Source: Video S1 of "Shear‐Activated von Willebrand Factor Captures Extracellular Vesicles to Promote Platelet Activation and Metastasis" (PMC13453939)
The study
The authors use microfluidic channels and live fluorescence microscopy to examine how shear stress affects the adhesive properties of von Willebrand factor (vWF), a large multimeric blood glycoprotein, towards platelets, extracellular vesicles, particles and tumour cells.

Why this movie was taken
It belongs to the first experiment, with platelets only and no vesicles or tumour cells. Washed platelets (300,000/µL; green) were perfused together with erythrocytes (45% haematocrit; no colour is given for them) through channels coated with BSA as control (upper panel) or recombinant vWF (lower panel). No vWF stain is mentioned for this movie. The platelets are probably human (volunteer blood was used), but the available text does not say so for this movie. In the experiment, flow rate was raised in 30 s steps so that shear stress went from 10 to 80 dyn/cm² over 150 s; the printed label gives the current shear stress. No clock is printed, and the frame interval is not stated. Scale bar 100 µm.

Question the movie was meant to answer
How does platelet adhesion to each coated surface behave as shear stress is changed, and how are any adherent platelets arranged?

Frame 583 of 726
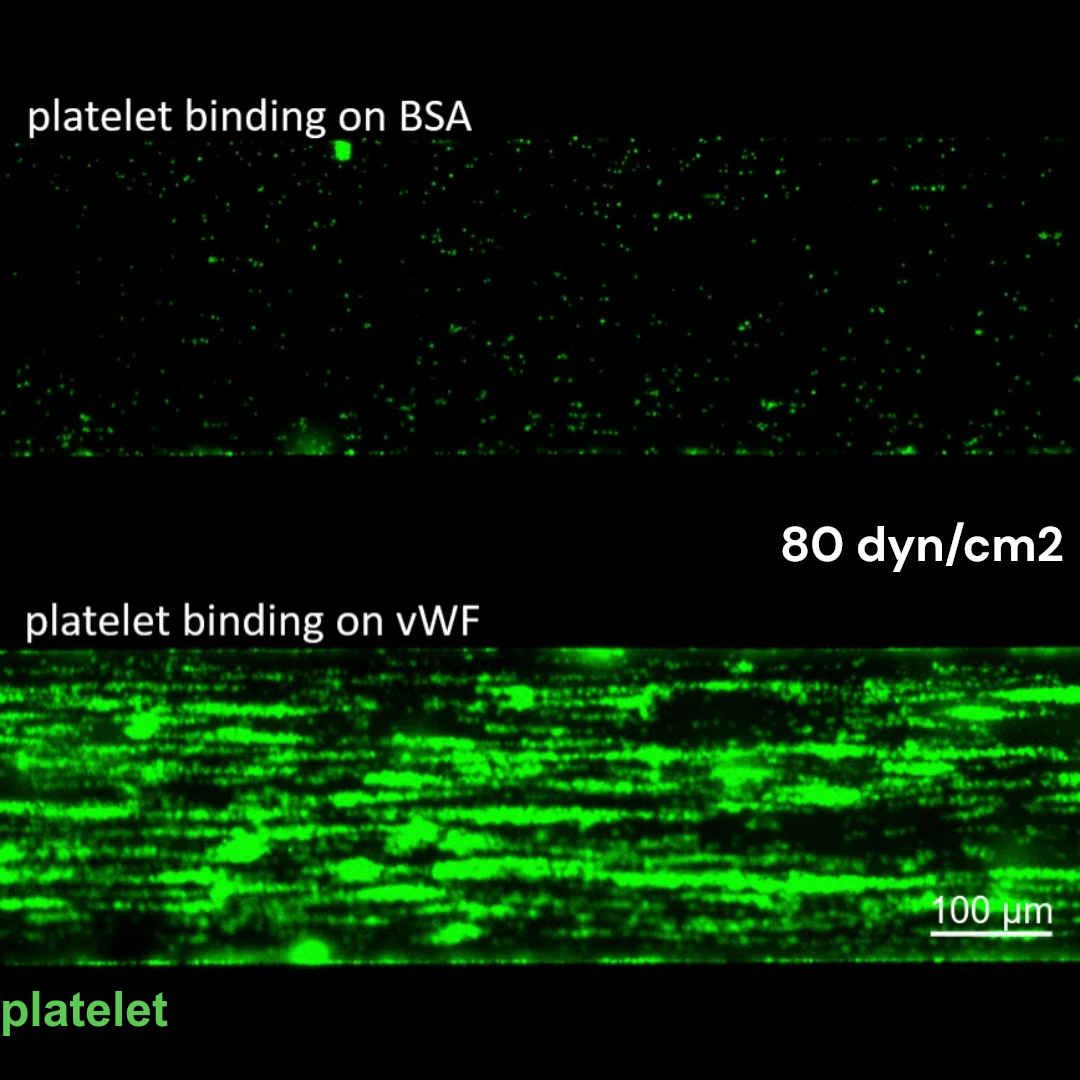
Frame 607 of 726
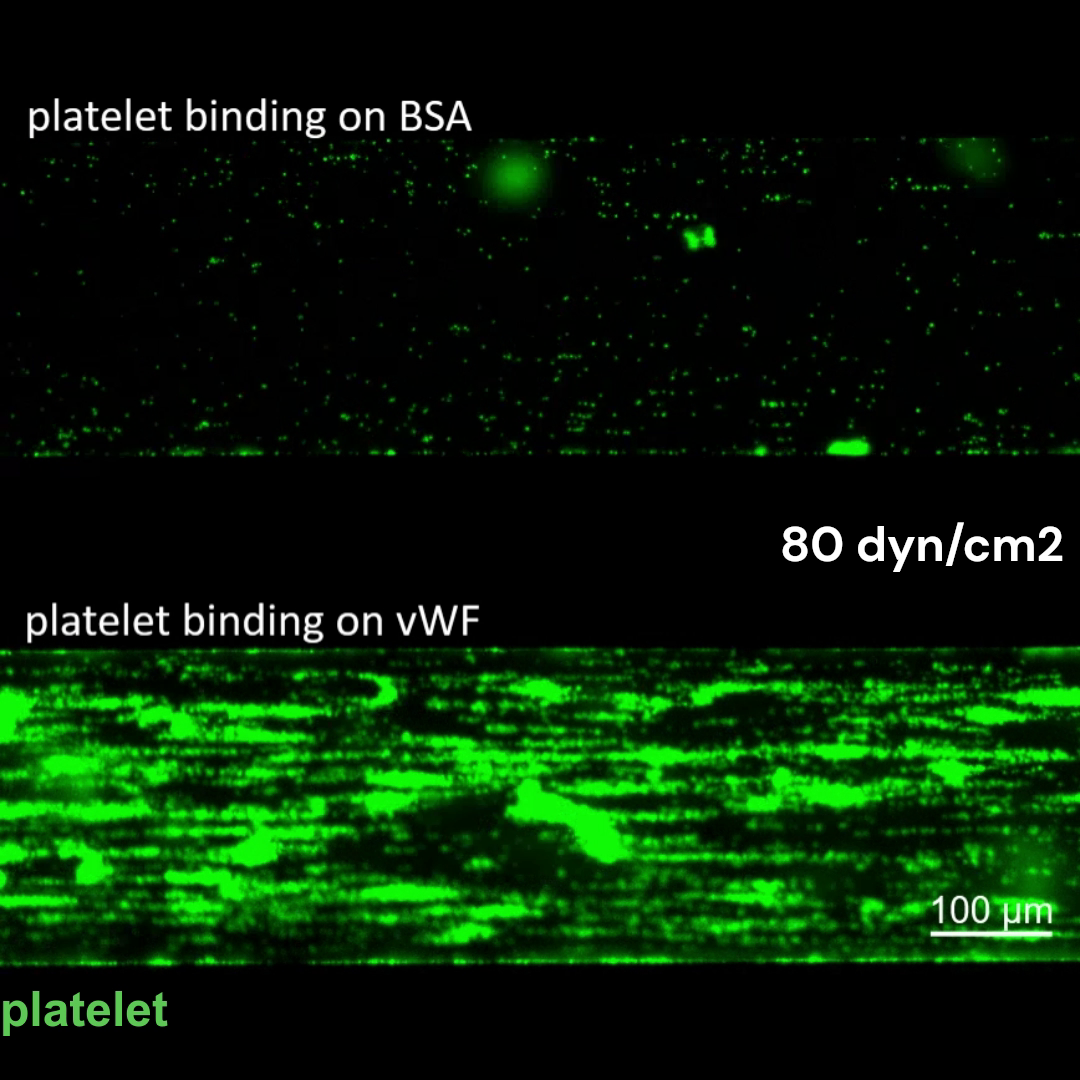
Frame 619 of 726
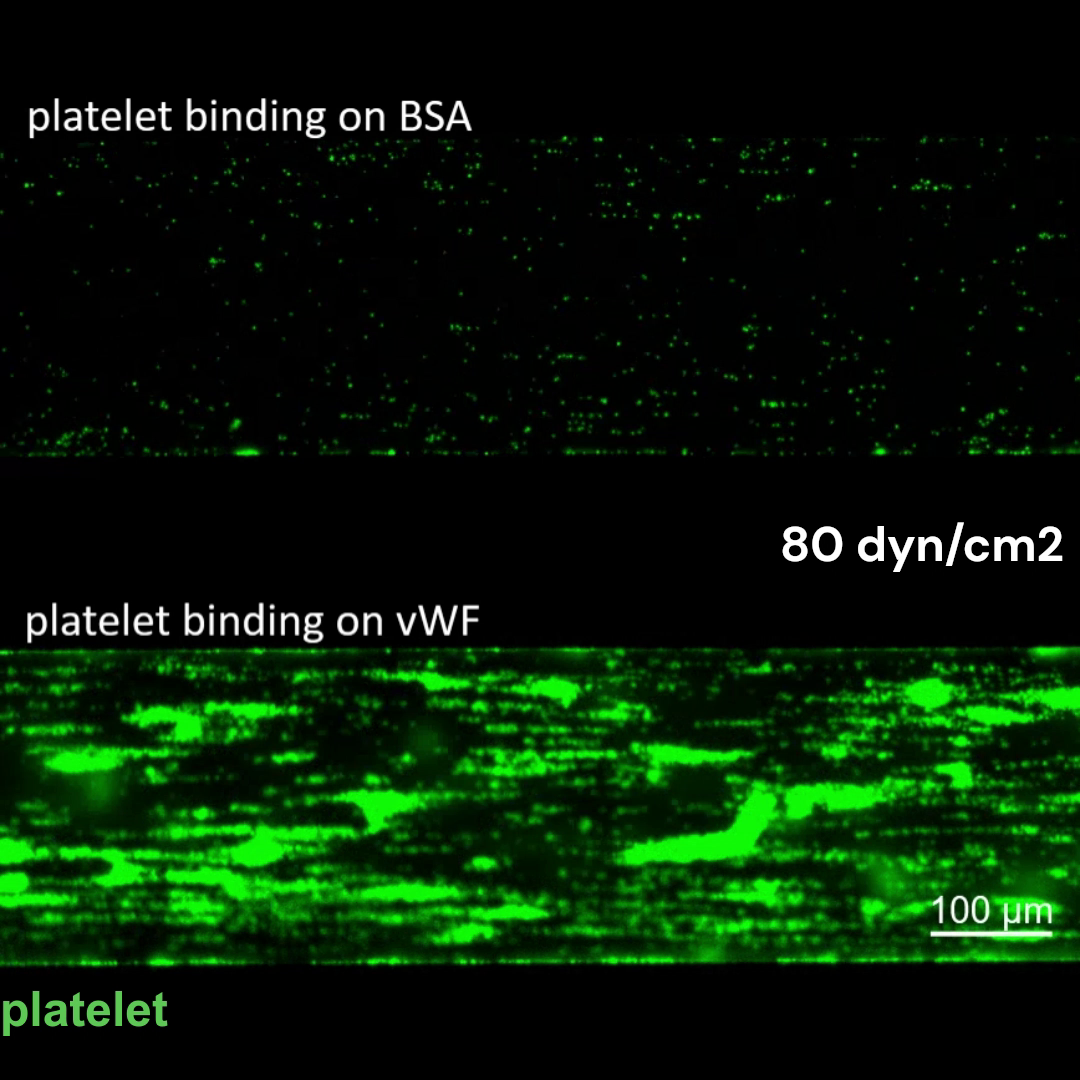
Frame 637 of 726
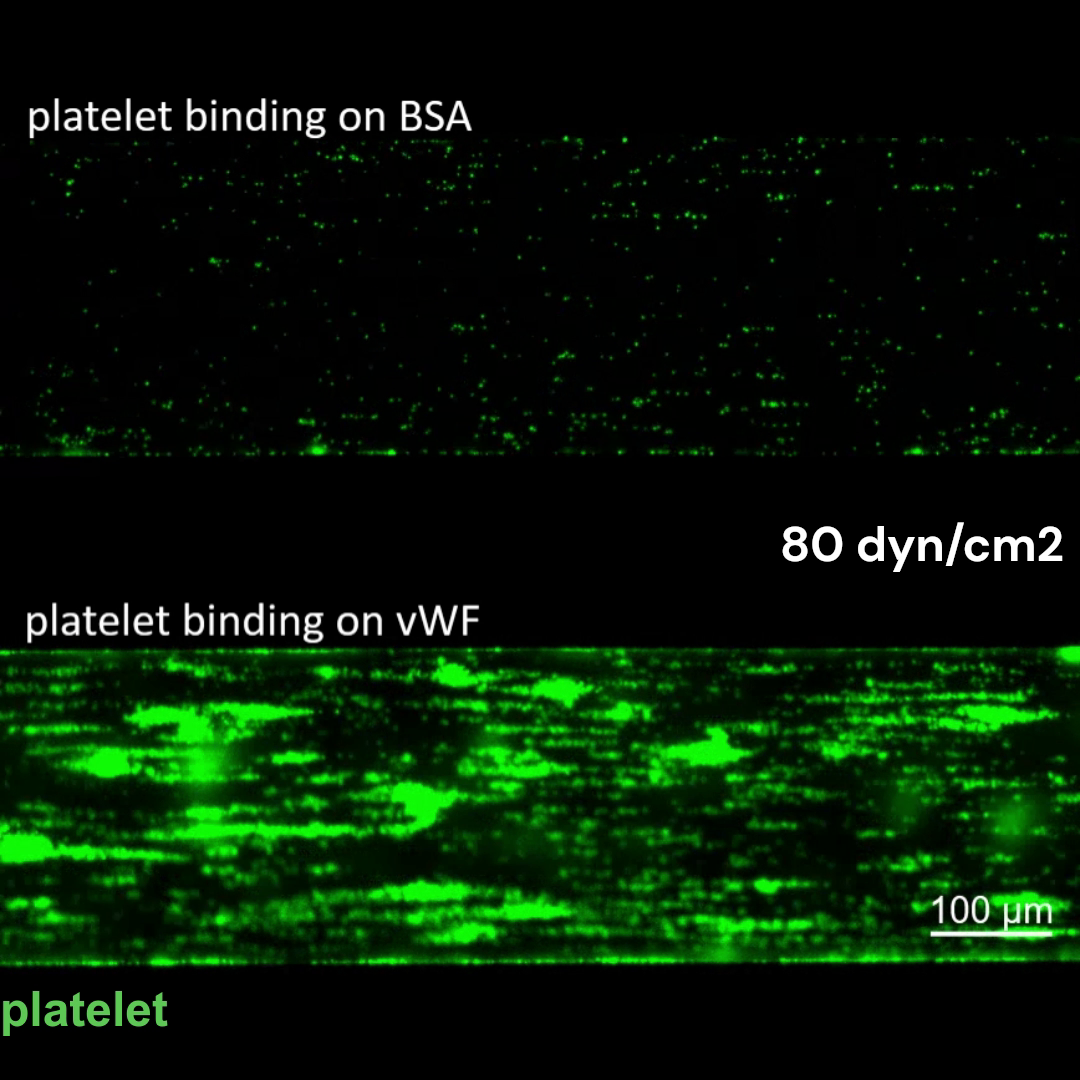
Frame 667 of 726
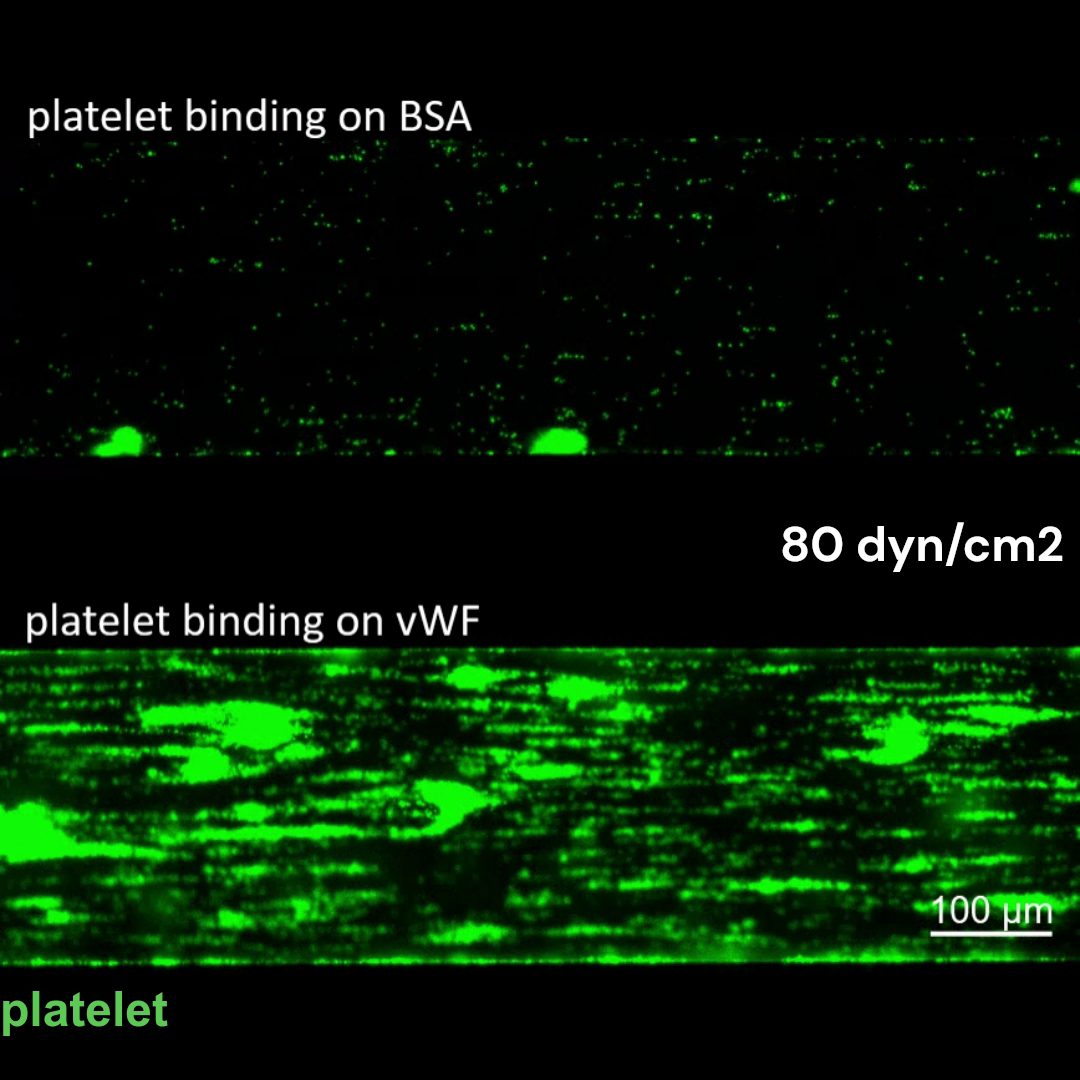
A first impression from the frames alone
Loss selects by size: bulky aggregates tear out in linked groups while thin strings survive beside and beneath them. Seen: from about frame 577 large masses repeatedly slide, bunch and vanish, often taking neighbours within one image step, yet thin rows of small platelets persist in the same field and partly through the cleared areas. Total signal falls by about a third, then roughly levels. Known: drag grows with the size of a body and how far it stands into the flow. Inference: platelet-platelet bonds outlast surface attachments, so growth creates its own failure condition and the layer approaches a capped thickness. That would mean vWF adhesion itself is not lost at high shear, only the excess built on it.

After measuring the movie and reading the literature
Stronger flow preferentially tears off wide platelet clumps
In this one movie, after the last rise in flow, wide platelet clumps on a von Willebrand factor surface were lost several times more often per image than thin platelet strings (33 of 346 against 36 of 1,688 observations), and thin strings close to a torn clump were lost more often than chance predicts.

What cannot be tested comes first. Height is hidden by saturation, vWF is unstained, there is no αIIbβ3 block, and the only other movie has almost no large bodies. So the failing bond, and a layer capped in thickness, remain conjecture. Everything below is one channel in one movie.

The event is real. Platelets build strings and flat clumps until file frame 577; then masses slide, fold into hooks and leave dark patches, 128 torn patches over 25 image steps. Mean signal falls 30% by frame 631 and then fluctuates around a level.

Width grades the risk. Of objects stationary for two images, 3/496 of the thinnest and 11/71 of the widest were gone in the next image, with a steady rise between; a stricter cut-off gives 3/496 and 6/71. Wide bodies fared worse than thin in 16 image steps, better in 4, and tied in 5, and worse in every band across the channel.

Losses cluster. Thin objects within 20 µm of torn bulk were lost 13 times in 107; moving the torn patches within the same step gives 5.6%, and borrowing them from other steps 2.3%, with no scramble reaching the observed value. Dragging is visible in places, but 23 of 36 thin losses lay farther away.

Thin strings survive better but are not spared. Narrow objects supply about half the net intensity lost, partly because they are gathered into masses. String pixels of frame 571 match frame 721 no better than chance, though slow rolling could cause that, since a 2.1% loss per image would leave more than half. Under torn bulk, distinct platelets are sparser than earlier.

Growth alone is a weaker trigger than the reader proposed. Bodies of 5.8-8.3 µm half-width were lost 0/790 times before and 45/655 after the last of three evenly spaced displacement jumps, which I infer are flow steps. Against this, 11 smaller patches and one large mass tore earlier. Three of four printed labels miss the jumps; Figure S1 gives no time course.

The source paper already says large conglomerates detach at 80 dyn/cm² through drag, and its Figure 1D shows a milder late decline. Earlier work describes string detachment into rolling aggregates above critical shear. New here are the counts by width and the neighbour effect: a modest extension of a known failure.

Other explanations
1. Growth alone reaches a critical size at fixed shear (about 15%). For: width-graded loss; the 1525 µm² mass torn at 511, before the step. Against: 0/790, 1/210 and 0/30 in the three classes above 5.8 µm before the step, and onset together with a field-wide displacement jump.
2. Clumps from upstream hit or collect bound material (about 10%, or a contributor). For: free clumps cross BSA from about frame 517 (supplied sheets). Against: summed intensity is nearly constant from 571 to 577 (32.3→31.9) while thin classes fall and the widest rises, as local gathering gives. Not excluded.
3. Neighbour effect is only shared timing or local patchiness. Tested by two scrambles and exceeded by the data (13/107 = 12.1% against at most 8.3% and 6.3%). Fine-scale patchiness of coating or flow is not excluded (about 25% as the sole cause of that part).
4. vWF fibres leave with their platelets (about 35% as the failing interface; compatible with the main explanation). Dark patches fit; remaining platelets argue against complete removal. No vWF stain.
5. Display, focus or sideways drift (about 3%). Against: opposite local changes in one image and a stable BSA field.

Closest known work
NEAREST: PMC13453939 (source, opened): already states that large conglomerates detach at 80 dyn/cm² because drag exceeds adhesion. Left as new: counted loss by width, the excess of nearby thin loss, and the before/after contrast at matched width, all from one movie.
PMC7488753 (opened, passages): on vWF-coated BioFlux channels, strings detach and rolling aggregates up to several 100 µm form above a critical shear rate. Same: a flow threshold, strings feeding mobile aggregates. Differs: soluble vWF, whole blood, no loss by size.
PMC12687593 (opened, passages): simulated vWF-platelet aggregates leave the wall layer beyond a certain size. Differs: free, not anchored.
PMC13218622, PMC7224566, PMC11106319, PMC10275038: search results only, not opened.

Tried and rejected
Net area by class alone misled: bulk is lost and re-made. Bulk-pixel loss without a stationarity filter includes passing clumps and was not used for the size claim. Printed labels as flow clock were rejected. Spot brightness near the wall as a gain check was uninformative (median ratio 0.67 at 721). My first wording, that strings supply most of the loss by being dragged, is withdrawn: narrow classes supply about half the net intensity loss, and only 13 of 36 thin object losses lie within 20 µm of torn bulk. 'Capped thickness' is untestable here: saturation, no height, about 16 plateau images.

